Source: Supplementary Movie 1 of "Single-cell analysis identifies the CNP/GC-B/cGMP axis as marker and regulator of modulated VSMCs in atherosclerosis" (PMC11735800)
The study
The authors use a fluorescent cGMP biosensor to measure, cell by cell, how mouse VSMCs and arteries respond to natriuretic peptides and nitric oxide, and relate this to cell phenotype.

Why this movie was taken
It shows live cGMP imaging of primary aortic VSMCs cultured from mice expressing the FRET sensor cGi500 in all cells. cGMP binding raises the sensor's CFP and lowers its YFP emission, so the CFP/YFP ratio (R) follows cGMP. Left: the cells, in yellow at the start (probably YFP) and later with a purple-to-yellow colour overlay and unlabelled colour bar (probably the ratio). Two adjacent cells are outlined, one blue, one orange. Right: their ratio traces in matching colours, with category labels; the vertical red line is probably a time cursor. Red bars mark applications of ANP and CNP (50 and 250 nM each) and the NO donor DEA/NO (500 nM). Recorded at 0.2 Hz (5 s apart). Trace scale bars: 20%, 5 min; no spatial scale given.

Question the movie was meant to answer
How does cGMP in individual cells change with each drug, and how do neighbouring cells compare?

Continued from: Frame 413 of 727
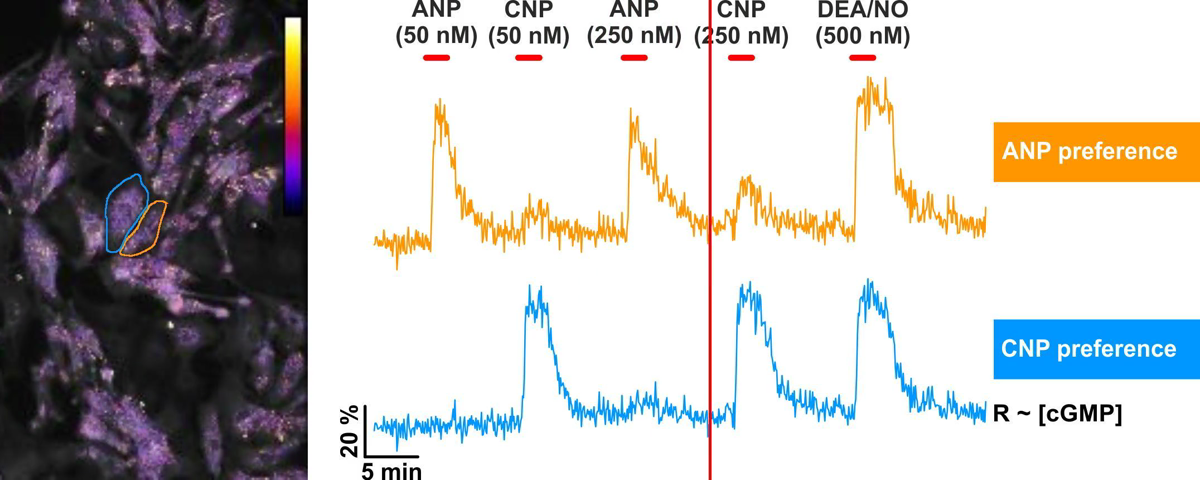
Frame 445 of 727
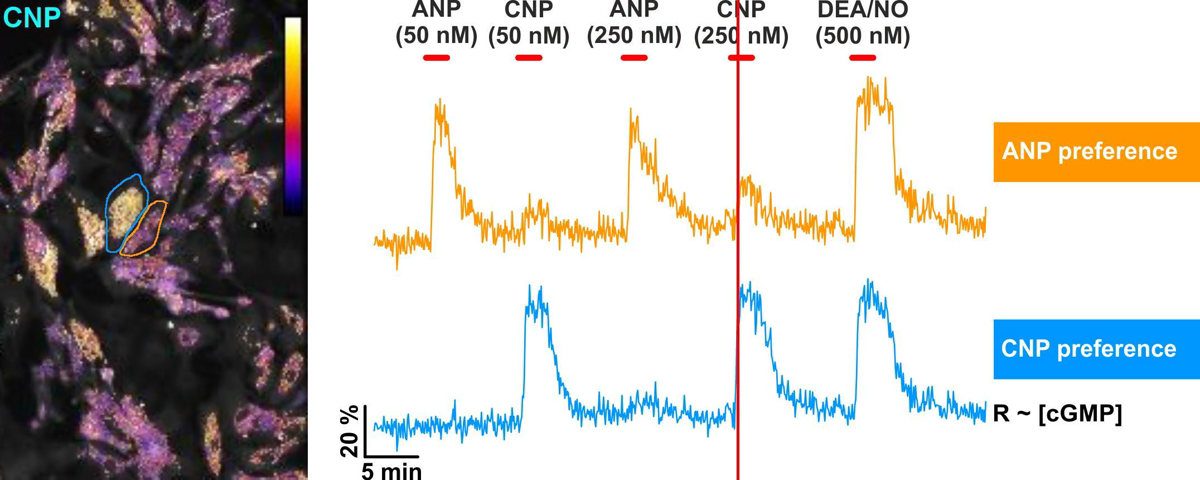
CNP has switched GC-B-type responders back on after more than two minutes of rest. Within about 25 seconds of its arrival, the CNP-preferring cell, the small cell beside it and other scattered cells climb steeply. These largely repeat the 50 nM pattern, so CNP responsiveness, like the ANP pattern, appears stable over the recording. The CNP-preferring cell peaks about as high as before, suggesting that either its GC-B or the sensor is near its ceiling, and that its sensor has not lost range during the recording.

The ANP-preferring cell also begins a modest rise, with a clearly larger trace bump than at 50 nM, and the cluster below brightens slightly. Sparse GC-B, or weak activation of GC-A by the higher CNP dose, could explain this. An unchanged peak next door argues against leakage, unless sensor saturation hides extra cGMP there.

The broad spindle cell to the left again responds first at its lower end and side. At 50 nM the rest of the cell caught up within about 10 seconds, and the YFP image shows one nucleus in this body, so it is probably a single cell. Its uneven start could reflect CNP reaching one end first, or cGMP needing seconds to spread and build up through the cytoplasm.

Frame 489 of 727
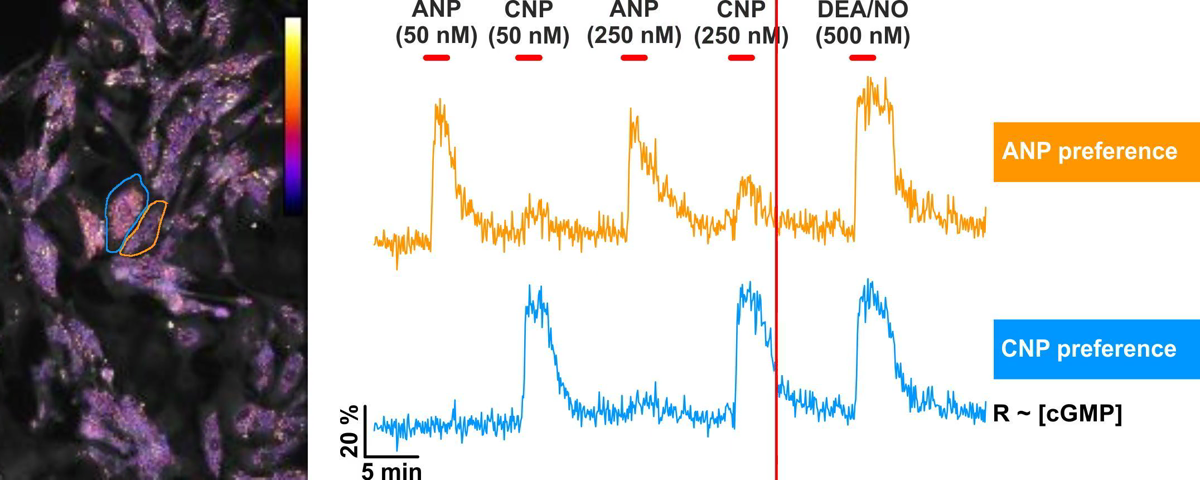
CNP-responsive cells have passed their peak and are clearing cGMP in the same staggered order as after 50 nM. The long cells to the right and the cluster below rise modestly, then fade around washout. The broad spindle cell begins to fall around the end of the pulse and is low within about two minutes, while the CNP-preferring cell and the small cell beside it stay high longer, then fall sharply over the last minute or so. The former still holds about a third of its rise. This repeated order suggests cell-specific termination, through phosphodiesterase activity or GC-B shutdown, although cells that accumulated more cGMP would also stay high longer.

The ANP-preferring cell's bump rises with its neighbour but falls well before it: it has lost over half its height about a minute after its peak, while the neighbour is still near the top. Leakage should have continued as long as the neighbour was full of cGMP, so the bump more likely reflects the cell's own weak response to CNP. Cells that do not touch the neighbour fade on a similar schedule, which supports this.

The slower end of the spindle nearly caught up within 10 to 20 seconds of the last note and both ends then faded together, as expected if they share one cytoplasm.

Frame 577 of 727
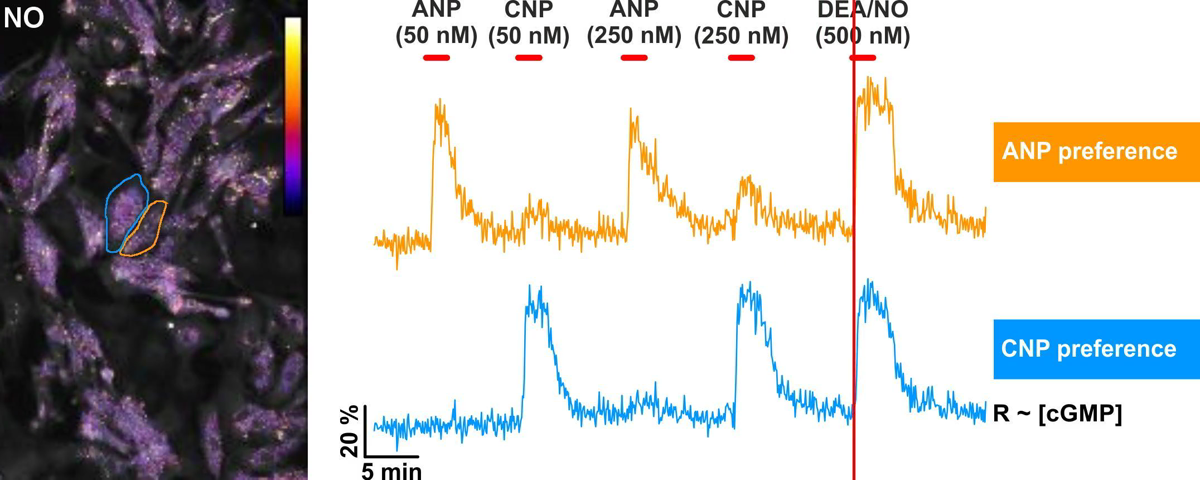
Phosphodiesterases have probably finished clearing the CNP-induced cGMP, and the culture is back near rest as NO arrives. The CNP-preferring cell loses most of its remaining rise in a little over a minute, the small cell beside it fades too, and a slow tail follows over several minutes. Its ANP-preferring neighbour stays flat, at its level before the second CNP pulse. The CNP-preferring cell instead ends slightly above that level, by about 3 to 4%, a step like the one after its first CNP pulse. Many other cells also rest slightly higher than at the start, so residual cGMP, incomplete sensor recovery and slow baseline drift all remain possible.

The cursor now meets both cells' upstrokes, but the overlay has not visibly brightened. NO crosses membranes and activates soluble guanylyl cyclase, so this pulse bypasses GC-A and GC-B. The traces already show both neighbours responding strongly. The ANP-preferring cell peaks higher than with ANP, so sensor saturation did not limit its ANP peaks; the CNP-preferring cell only matches its CNP peak, leaving a sensor ceiling possible there.

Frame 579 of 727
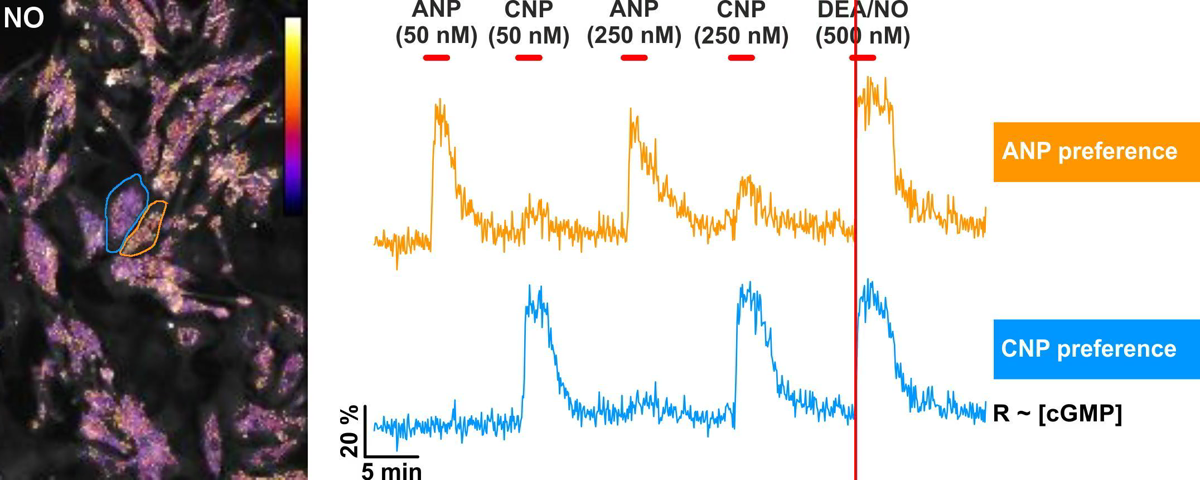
NO has switched on cGMP synthesis across most of the culture within about 10 seconds, in ANP and CNP responders alike. The cluster below the pair, the cells to the right and above, and the "broad spindle cell" to the left all raise their ratio. DEA/NO probably supplies NO that crosses the membranes and activates soluble guanylyl cyclase, so widespread responses mean that cells silent to one peptide generally retain this cytosolic route.

The rise is not yet uniform. The ANP-preferring cell brightens along its length, while its CNP-preferring neighbour shows only a slight, patchy increase and the small cell beside it has hardly changed. The neighbour's trace turns steeply upward right at the cursor, so this is a brief lag rather than a failure to respond. Because the pair touch, less soluble cyclase or faster phosphodiesterase activity could explain the lag better than uneven delivery, though a few seconds' difference in NO arrival cannot be excluded.

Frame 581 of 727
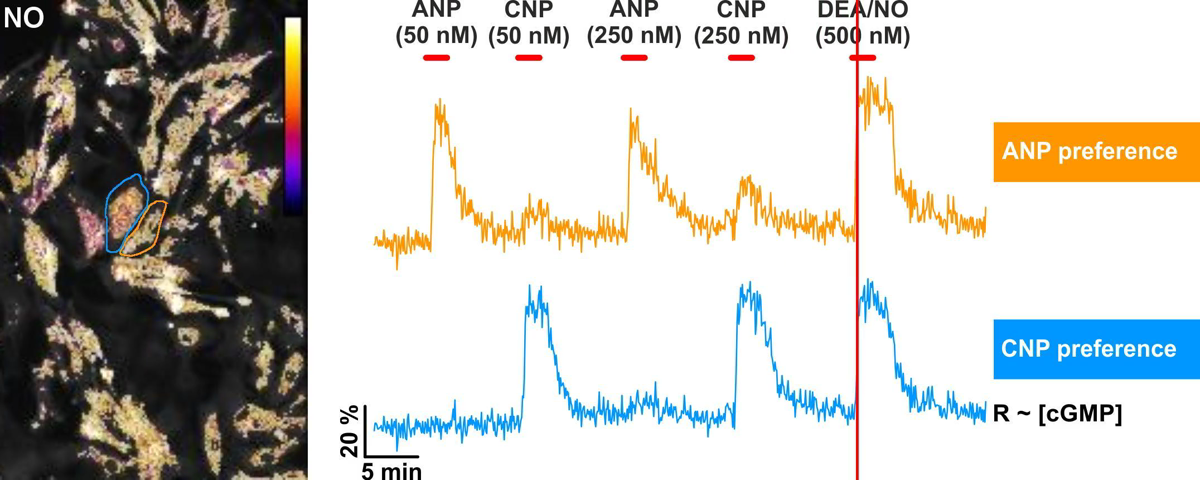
Soluble guanylyl cyclase has driven cGMP close to the top of the ratio scale in most of the culture within about 10 seconds. Strong, slow and weak peptide responders now climb almost together, so their earlier differences probably arose mainly at GC-A and GC-B rather than from a general inability to accumulate cGMP.

The ANP-preferring cell is high along its whole length. Its CNP-preferring neighbour has gone from slight to substantial but still trails, while the small cell beside that neighbour rises only to a lower level. This confirms a lag rather than a failure, and less soluble cyclase or faster breakdown in these two cells remains plausible.

The broad spindle cell is now high along its whole length, and its two ends rise more evenly than with CNP, where the lower end led by about 10 seconds. NO enters across the whole cell and activates a cyclase throughout the cytosol, which could explain the more even start; unequal GC-B along the membrane or staggered CNP arrival could have produced the earlier lead. The near-maximal display could mask remaining differences.

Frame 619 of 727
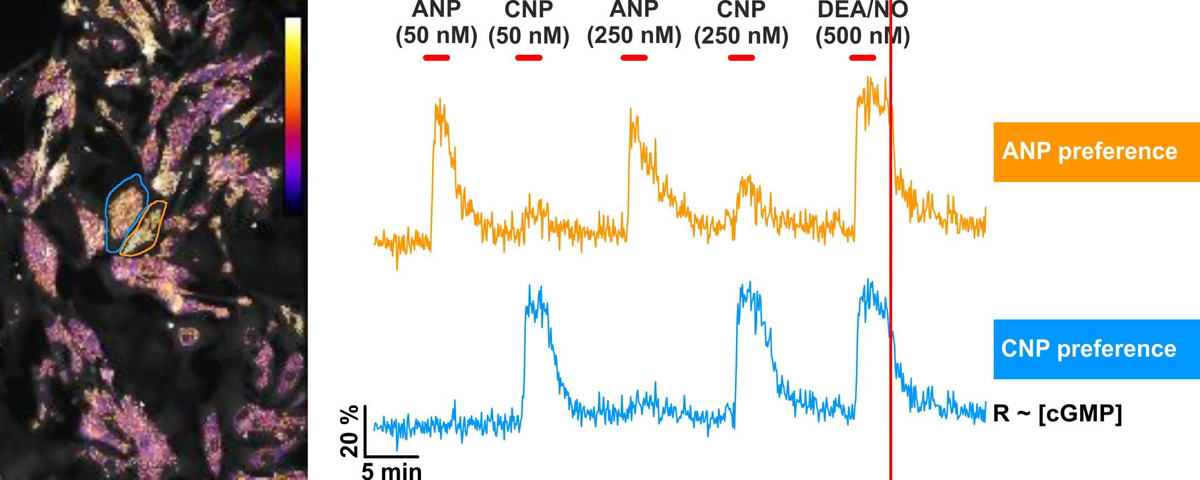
Phosphodiesterases are now probably outpacing soluble guanylyl cyclase as NO disappears, clearing cGMP cell by cell. In isolated smooth muscle cells, DEA/NO gives only a transient NO pulse even without washout (PMC3395022), so both donor decay and washout may end the drive here. The CNP-preferring cell first catches up within about 30 seconds and the small cell beside it within about a minute, so their lag was brief. Around washout, the long cells above the pair fade first; the broad spindle cell and the cluster below follow over the next minute or so.

The CNP-preferring cell still holds over half its rise, so the spindle again clears before it, as after CNP. Because NO bypasses GC-B, this repeated order favours differences in breakdown over differences in GC-B shutdown, although unequal cGMP accumulation remains possible.

The ANP-preferring cell and a bright patch just above the pair stay near their peak longest. With ANP this cell declined early despite lower peaks, so GC-A desensitisation now looks likelier than PDE5 activation alone, unless NO-driven cGMP saturates its sensor and hides an earlier decline.

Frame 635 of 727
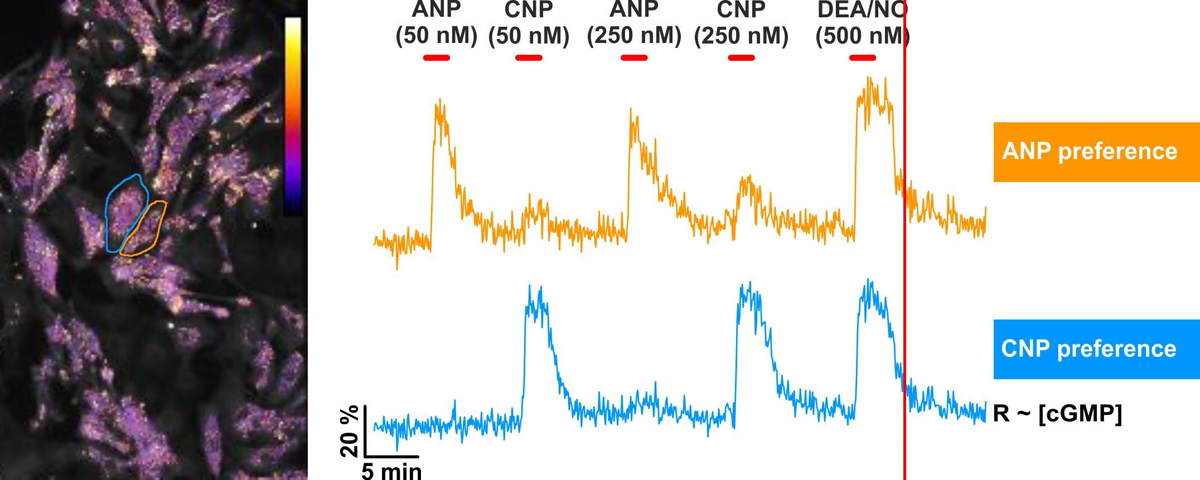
The cells are clearing their NO-driven cGMP, and the ANP-preferring cell, the later of the outlined pair to begin, now drops fastest. It stays high for about 10 to 15 seconds more, then collapses within roughly 10 seconds to about the level of its CNP-preferring neighbour, which declines gradually over the whole interval. Both then keep a small remainder of their rise. A bright patch just above the pair holds on about 15 to 30 seconds longer before fading, so clearance is still set cell by cell.

A long plateau ending in a cliff fits a saturated sensor, with cGMP falling unseen until it enters the measurable range; a sudden loss of soluble cyclase drive, with PDE5 already activated, could add to it. This weakens my argument that GC-A desensitisation is likelier than PDE5 activation as the brake on ANP. The cell can evidently clear cGMP quickly, so its slow decline after 250 nM ANP more probably reflected lingering GC-A activity than weak breakdown, unless NO boosted PDE5 further.

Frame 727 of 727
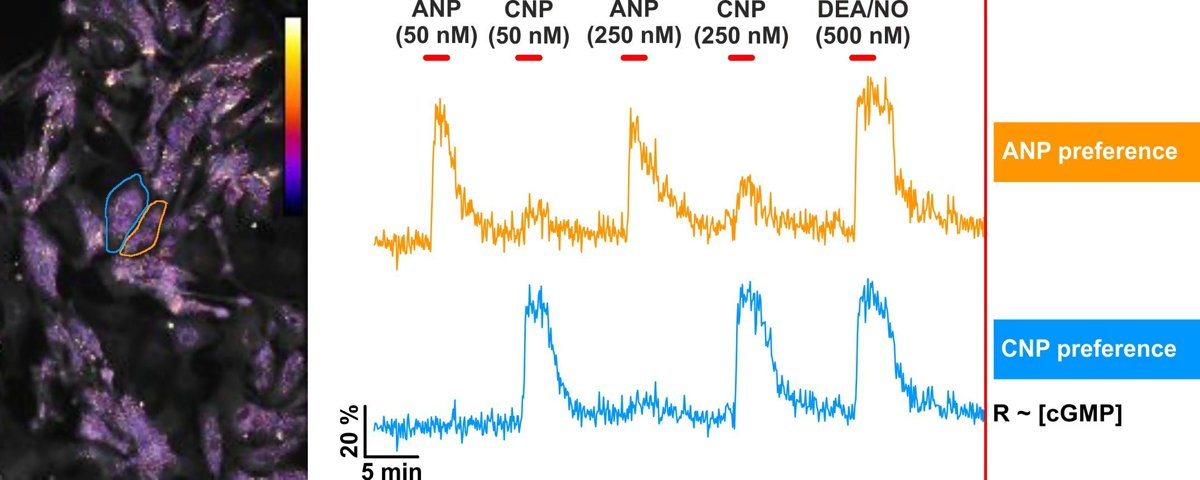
Phosphodiesterases have probably cleared most of the NO-driven cGMP, bringing the culture back near rest. The fast phase is over: the CNP-preferring cell loses much of its remainder within one to two minutes and ends close to its pre-NO level, while the ANP-preferring cell drifts down over about six minutes and settles near its own. The bright patch just above the pair also fades.

The ANP-preferring cell thus shows a slow tail even after NO, without peptide bound to GC-A. This qualifies my last note: slowing breakdown at low cGMP, or slow sensor recovery, could explain part of its tail after 250 nM ANP. A small patch farther up and some process tips stay high even now, which favours background over slow clearance there.

Overall, touching cells in one bath keep distinct, repeatable peptide preferences yet share a strong, reversible NO response. This fits different GC-A and GC-B activity, though the movie does not measure receptor levels directly.

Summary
Vascular smooth muscle cells set their cGMP by balancing synthesis by cyclases against breakdown, probably mainly by phosphodiesterases. From other work, ANP acts through GC-A, CNP through GC-B and NO through soluble guanylyl cyclase. Times are estimated from the cursor and 5 s frame interval, counted from the trace start (about frame 31).

The cells rested at low cGMP until 50 nM ANP (about 5–7 min) raised it in a subset, including the ANP-preferring cell but not its touching neighbour. CNP at 50 nM (13–16 min) reversed the pair's roles. Largely the same cells answered 250 nM ANP (23–26 min) and CNP (34–36 min), but the second ANP response was typically about a quarter weaker, whereas the second CNP response was nearly unchanged. DEA/NO (45–48 min) raised cGMP in most cells, including both neighbours. Responses often rose within seconds, about half a minute after the peptide pulses began, and cleared over minutes at cell-specific rates. Both outlined cells were near rest by about 58 min, slightly above their original baselines.

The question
The movie answers clearly for this pair and partly for the population. One neighbour responds strongly to ANP (frames 97–107, 321) and the other to CNP (203, 445), repeatably. Preference is strong but not absolute: 250 nM CNP gives the ANP-preferring cell a clear, smaller rise, and 250 nM ANP gives its neighbour a small, slow hump (413). Both respond strongly to NO (579–581), so the silent cell had a working sensor and could accumulate cGMP.

Across the field, cells responding more to ANP tend to respond less to CNP, with many dual responders, but only two traces are given. Differing GC-A and GC-B activity is the likely cause; receptors were not measured. In earlier work on such cultures, ANP preference went with high contractile markers and CNP preference with low ones (PMC4565626); this movie does not test that link.

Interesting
First, touching cells share little detectable cGMP, even when one is near its peak (107, 203). During 250 nM CNP the ANP-preferring cell's bump fades while its neighbour is still full (457–473), so its own weak CNP response explains it better than leakage. Fibroblasts in the heart can pass cGMP to muscle cells through gap junctions (PMC10172304), so these cells may be poorly coupled, or the receiver may degrade what enters. I am fairly confident for this pair. Raising cGMP in one cell by uncaging, with phosphodiesterases inhibited, and tracking dye transfer would test this.

Second, the broad spindle cell clears cGMP before the CNP-preferring cell after both CNP pulses and NO (245, 489, 619), and begins to fall while 50 nM CNP is still present. This suggests cell-specific breakdown; confidence is moderate, because accumulation differs and GC-B shutdown could contribute to the CNP declines. Calibrated cGMP and selective phosphodiesterase inhibitors would help.

Third, the ANP-preferring cell's cGMP declines during ANP (131, 413) but holds, then collapses, after NO (619–635), and most ANP responders answer a fivefold higher dose more weakly (413). The near-unchanged CNP repeat and strong NO response argue against general sensor loss. GC-A desensitisation fits the weaker repeat; PDE5 activation and, after NO, sensor saturation could contribute, and confidence in any one is low. A lower-affinity sensor, reversed dose order, PDE5 inhibition and sustained ANP would separate them.

